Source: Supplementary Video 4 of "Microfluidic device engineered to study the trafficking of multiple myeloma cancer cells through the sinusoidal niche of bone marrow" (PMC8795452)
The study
The authors build a device with a flowing sinusoid chamber and a collagen-filled stroma chamber, separated by a transparent polyester membrane with pores of about 10 µm. Human endothelial cells (EA.hy926) line the sinusoid side; human stromal cells (HS-5) and human myeloma cells (MM.1S) are mixed into the collagen.

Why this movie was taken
It is an enlarged area (ii) of a time-lapse (Supplementary Video 2) of MM.1S behaviour with the chemokine CXCL12 (640 ng/mL) added to the sinusoid medium after 26 h of culture; imaging covered the following 4 h. In the parent video endothelial cells are labelled green (CMFDA), stromal cells red (CMTPX) and MM.1S cells are unstained; this crop looks greyscale. The view is probably from the stroma chamber into the sinusoid chamber. The red arrow marks an MM.1S cell; the white arrow labelled "Pore" marks a membrane pore. Single panel, 25 frames; frame interval, exact time span and scale bar not given.

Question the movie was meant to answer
What, if anything, does the marked MM.1S cell do relative to the membrane pores over time?

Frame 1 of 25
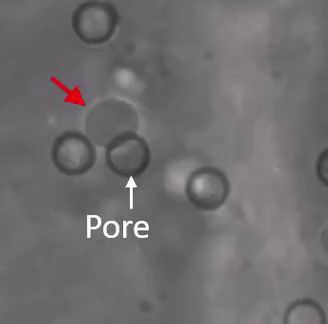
Myeloma cells normally stay in the marrow partly because stromal cells secrete CXCL12. In other work, CXCL12 acts through CXCR4 and Gi-type signalling to drive myeloma chemotaxis, with RhoA activated downstream (PMC3164673), and the axis supports VLA-4-type adhesion (PMC8069569). Here CXCL12 is added on the sinusoid side, which should oppose or reverse the usual cue and tempt MM.1S cells out of the stromal collagen. To leave, a cell must find a membrane pore, deform through it and then meet the endothelium; the membrane itself is rigid plastic, so the pores are the only way across.

The marked MM.1S cell now sits beside the labelled pore, its edge overlapping the rim. Its outline is smooth and round, with no clear protrusion or uropod, so it shows no obvious migratory polarity yet. The cell is about a quarter wider than the outer rim, or 12 to 13 µm if the rim is 10 µm, so passage would require real squeezing, with the nucleus as the likely limit. The labelled pore looks partly filled, with an oblique boundary across it that its neighbours lack, and the wider-field recording (Supplementary Video 2) shows a dark body at the pore as well as beside it. This may be a lobe of the cell already entering, or another cell beneath. Overlap in projection proves neither contact nor entry, and one frame cannot show whether CXCL12 is drawing the cell there.

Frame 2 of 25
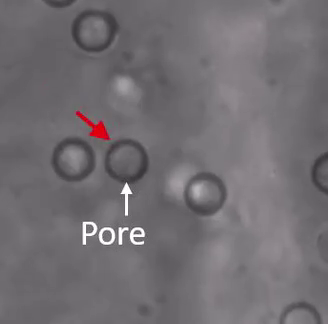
The marked MM.1S cell has apparently moved from beside the labelled pore into it. Its round body has gone from the membrane surface, the oblique boundary across the pore has gone too, and in the wider-field recording the two dark bodies seen before, one beside the pore and one at it, have become one at the pore. This favours a cell that had already begun to enter and has now drawn in the rest of itself. The grey of the pore is weaker evidence, because it was nearly as grey before, and the brightness of the two nearest pores probably comes partly from rounded cells lying over or beside them in another plane.

Because the cell was about a quarter wider than the pore, it must have narrowed and probably lengthened along the pore axis. CXCR4 signalling could drive this through actin protrusion at the front and myosin contraction at the rear, with the nucleus deforming as it follows. The wider recording's clock steps ten minutes per frame, so entry took at most about ten minutes and its intermediate shapes are unseen.

Passive pushing by pressure is possible. So is loss of the marked cell from the surface while a different cell already occupied the pore. Exit into the sinusoid is not shown, nor is dependence on CXCL12.

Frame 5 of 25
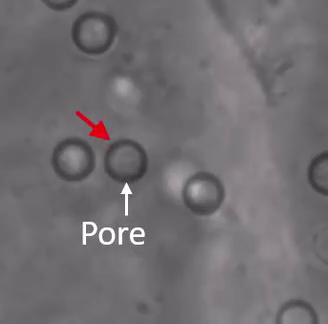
The marked MM.1S cell appears to stay lodged in the pore rather than passing straight through: no body reappears at the rim, the pore stays grey, and the wider-field recording keeps a single dark body centred on the pore. A faint curved contour just within the rim, clearest soon after entry, is probably the cell's edge against or near the plastic wall, suggesting small adjustments in shape or depth. Entry took at most about ten minutes, whereas this dwell has already lasted about thirty. The nucleus may be slowing the cell, or the cell may be adhering to the wall or probing the endothelium beyond; in other leukocytes, a stiffer nucleus impairs passage through narrow pores (PMC6288403). Its position along the pore axis cannot be read from this view.

Farther away, a dark, tapering, frayed strand appears abruptly by the current frame. It lies at the border of the channel, so it could be the edge or process of a spread cell, but debris, a focus change or a feature of the device edge would look similar, and nothing links it to the marked cell.

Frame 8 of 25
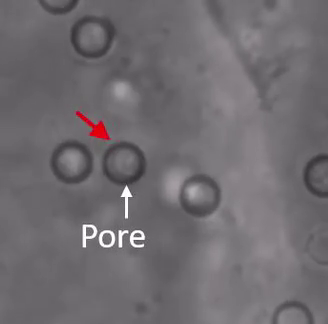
The marked MM.1S cell probably still occupies the pore, but what fills the opening is becoming less uniform. The even grey persists at first, then turns faintly mottled and a slightly lighter centre appears by the current frame. The cell may be shifting along the pore axis or rearranging its cytoplasm and nucleus while confined, which would change how it bends transmitted light. The pore is not emptying: in the wider-field recording the dark body at the pore stays as dark as before. No rounded body emerges beside the rim, so the cell has not visibly backed out, and exit on the sinusoid side remains unproven.

The dark strand farther away keeps its form and shifts with the pores as the whole view drifts. This makes loose debris less likely and favours something fixed to the membrane, either an attached cell edge or part of the device; which of these is unclear without the labels.

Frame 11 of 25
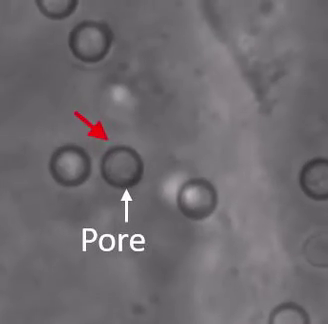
The marked MM.1S cell most likely remains lodged in the pore, which has returned to an even grey after a brief mottled phase, while the adjacent pore keeps its bright centre throughout.

Because the neighbouring pore did not fluctuate in the same way, a general focus change is a weaker explanation. The cell probably moved slightly along the pore axis or shifted its nucleus and organelles while staying confined, though a change in a cell overlying or underlying the pore could look similar. The wider-field recording agrees, with one dark body still centred near the pore. Such a stall, now about ninety minutes long, could reflect a nucleus resisting further squeezing, adhesion to the wall, or endothelium covering the far opening. No body has reappeared beside the rim, so there is still no sign of retreat, and none of completed exit.

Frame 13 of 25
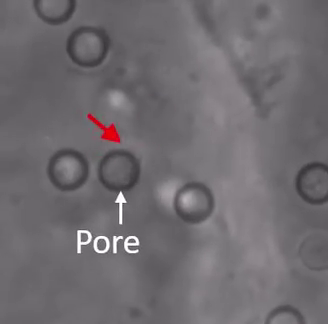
The marked MM.1S cell probably makes a brief, partial shift within the pore and then largely recentres. A small dark, oblique feature appears inside the rim and is gone by the current frame; in the same frame of the wider-field recording, the dark body lightens at the pore and spreads toward the rim on the side where the cell first sat, then darkens at the pore again. Two views focused at different depths changing together makes a chance flicker less likely, although the body does not come out and no lobe is visible.

The shift suggests that the cell is not inert. Its own contractility or outside pressure may be working against resistance from the nucleus, wall adhesion or a covered far opening; the view cannot separate these. The even grey filling alone is only indirect evidence of occupancy, because other pores also vary in brightness and texture. No rounded cell has reappeared beside the rim, and exit into the sinusoid remains unseen.

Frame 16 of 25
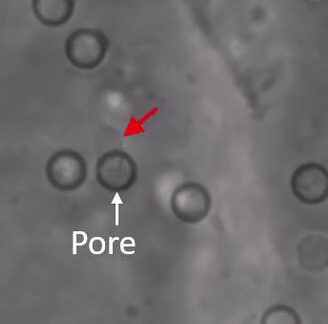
The marked MM.1S cell has probably ended its stall and is pushing part of its body back out of the pore. The oblique feature inside the rim returns first. A faint, smooth grey lobe then shows as a narrow patch against the rim and broadens into a rounded outline about two-thirds as wide as the pore's outer rim. In the wider-field recording the dark body leaves the pore centre over the same interval and reappears beside it, leaving the pore lighter, so flicker is unlikely. Fine contours remain inside the pore, consistent with a cell partly in and partly out, as suspected at the start.

The lobe could be an actin-driven protrusion or a bleb, in which myosin contraction drives cytoplasm out at a weak spot in the cortex; its smooth edge does not decide between them. The nucleus may still be confined.

Which face of the membrane the lobe lies on is the key uncertainty. It emerges over the same part of the rim where the cell first sat and looks similarly dark in the wider recording, which favours a return to the starting side over exit into the sinusoid without proving it. Another cell sliding past the pore is less likely but possible. The earlier stall was therefore a pause, not permanent trapping.

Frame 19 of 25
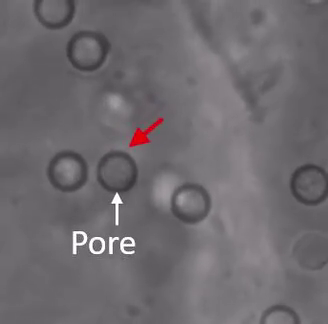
The marked MM.1S cell has probably drawn its protruding lobe back into the pore, so the emergence was an excursion of about thirty minutes rather than the start of an exit. The lobe first shrinks to a smaller, sharper rounded outline overlapping the rim, while a contour persists inside the pore, as expected of one body straddling the edge. It then disappears, and the pore returns to even grey through the current frame. In the wider-field recording the dark body beside the pore disappears at the same time and the pore itself darkens again, which supports re-entry over loss of the cell from view.

This repeats the sequence seen at the start, suggesting a cell that can reverse at the opening. Cortical actomyosin could be pulling the lobe in while the rest of the cell anchors within the pore. At its widest the lobe was only a little over half the width of the original cell, so a large lobe fits better than emergence of the whole body. Such reversals would fit weak or unstable polarity, perhaps because CXCL12 from HS-5 cells competes with the added chemokine, but this is a guess. The cell may still lie in the pore or just beyond its far mouth, so crossing remains unproven.

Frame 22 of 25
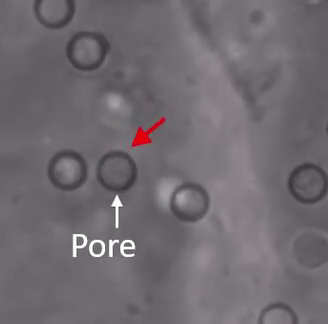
The marked MM.1S cell shows no new excursion: the pore keeps its even grey filling throughout, no lobe or rounded body returns beside the rim, and the wider-field recording keeps a dark body centred on the pore. The cell therefore most likely remains at the opening in a second dwell, with its pull or push again balanced by wall adhesion, nuclear stiffness or a covered far opening. A cell resting directly under the far mouth of the pore could look the same, so the depth it has reached is still unknown.

Near the next pore, a bright, blurred body varies slightly in width without a sustained approach to the rim. It coincides with a rounded, unstained cell that is sharp in the wider recording, which is focused on another plane, so it is probably an MM.1S cell off the membrane and not one entering that pore. The dark strand keeps its form, consistent with a stable attached structure.

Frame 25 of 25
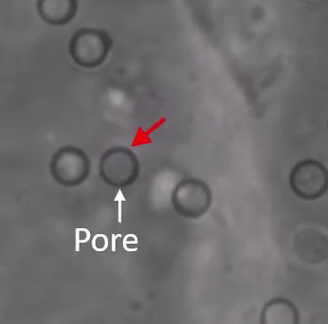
The marked MM.1S cell ends the movie with no visible new move: the labelled pore stays evenly grey, no lobe or rounded body appears at its rim, and the wider-field recording still shows a dark body at the pore at its last time point, four hours. The cell has thus probably not left the site, though whether it is within the pore or just beyond its far mouth cannot be told.

Over the whole movie, the best-supported sequence is apparent entry, a dwell of about two hours, one partial re-emergence lasting about half an hour, and a second dwell of more than an hour. Myosin-driven squeezing against a resisting nucleus could produce this, but neither completed crossing nor a role for CXCL12 is shown.

The bright, blurred body by the next pore, probably a rounded cell in another plane, broadens and lengthens while its centre shifts slightly away from the rim, and the interior of that pore dims as it does so. A cell changing shape or depth would explain both, and would also show that pore brightness depends partly on cells lying over it. The dark strand stays put, as an attached structure would.

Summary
Myeloma cells are held in marrow partly by stromal CXCL12. Here the added CXCL12 on the sinusoid side could draw MM.1S cells through pores, where a cell must deform and its nucleus probably limits passage. The wider-field recording of the same area (Supplementary Video 2) carries a clock stepping ten minutes per frame and matches this movie event for event, so the 25 frames span about four hours.

In frame 1 the marked cell is round, about a quarter wider than the pore rim, and overlaps it. By frame 2, within ten minutes, its body has gone from the surface, suggesting rapid entry. It then apparently dwells for about two hours, with a brief partial shift around frame 12. In frames 15 to 17 a smooth, rounded lobe grows out over the rim to about two-thirds of the pore's width, then shrinks; it is gone by frame 18. From then to frame 25 nothing re-emerges. The wider recording agrees: a dark body sits at the pore, moves beside it in frames 15 to 17, then returns and stays.

Actomyosin squeezing against nuclear stiffness or wall adhesion could explain dwell and reversal, but pressure or a second cell could contribute. Grey filling alone is only indirect evidence of occupancy.

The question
The movie answers this partly. The marked MM.1S cell changes position relative to one pore: it lies beside and over the rim (frame 1), apparently enters (frame 2), remains for a long interval, partly re-emerges (frames 15 to 17) and withdraws to the pore again (frames 18 to 25). This supports repeated interaction with the pore, probably including entry.

It does not show completed crossing, although the authors' caption calls the cell transmigrating. Neither view shows how deep the cell is or which face of the membrane the lobe is on; emergence over the same part of the rim where the cell started favours the same face. Identity is inferred, because the pore was already partly occupied in frame 1. Without a no-CXCL12 comparison among these movies, the chemokine's role cannot be judged.

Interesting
First, apparent entry takes at most about ten minutes, whereas the following dwell lasts about two hours. This could mean that the nucleus or a covered far opening limits passage. Confidence is moderate for the timing and low for the cause. Test with a nuclear dye, faster confocal z-stacks, and lamin A/C or myosin II perturbation.

Second, the lobe emerges and withdraws, which could mean unstable polarity between opposing CXCL12 sources, or blebbing. A marked cell at another pore (Supplementary Video 5) also disappears at a rim and later shows a smooth lobe there, so reversal may not be unique to this cell. Confidence is high that something emerged, low for the mechanism. Test with an F-actin reporter, blebbistatin, the CXCR4 blocker AMD3100 and a reversed gradient.

Third, another smooth, rounded body near distant pores is present from the first frames, partly cut off by the edge of the view, and its outline grows clearer by frame 25 without entering a pore. Like the marked cell it is dark in the wider recording, so it could be a second MM.1S cell at the membrane that does not enter. If so, being near a pore may not be enough. Confidence is low. Test by labelling MM.1S cells and tracking many in three dimensions.

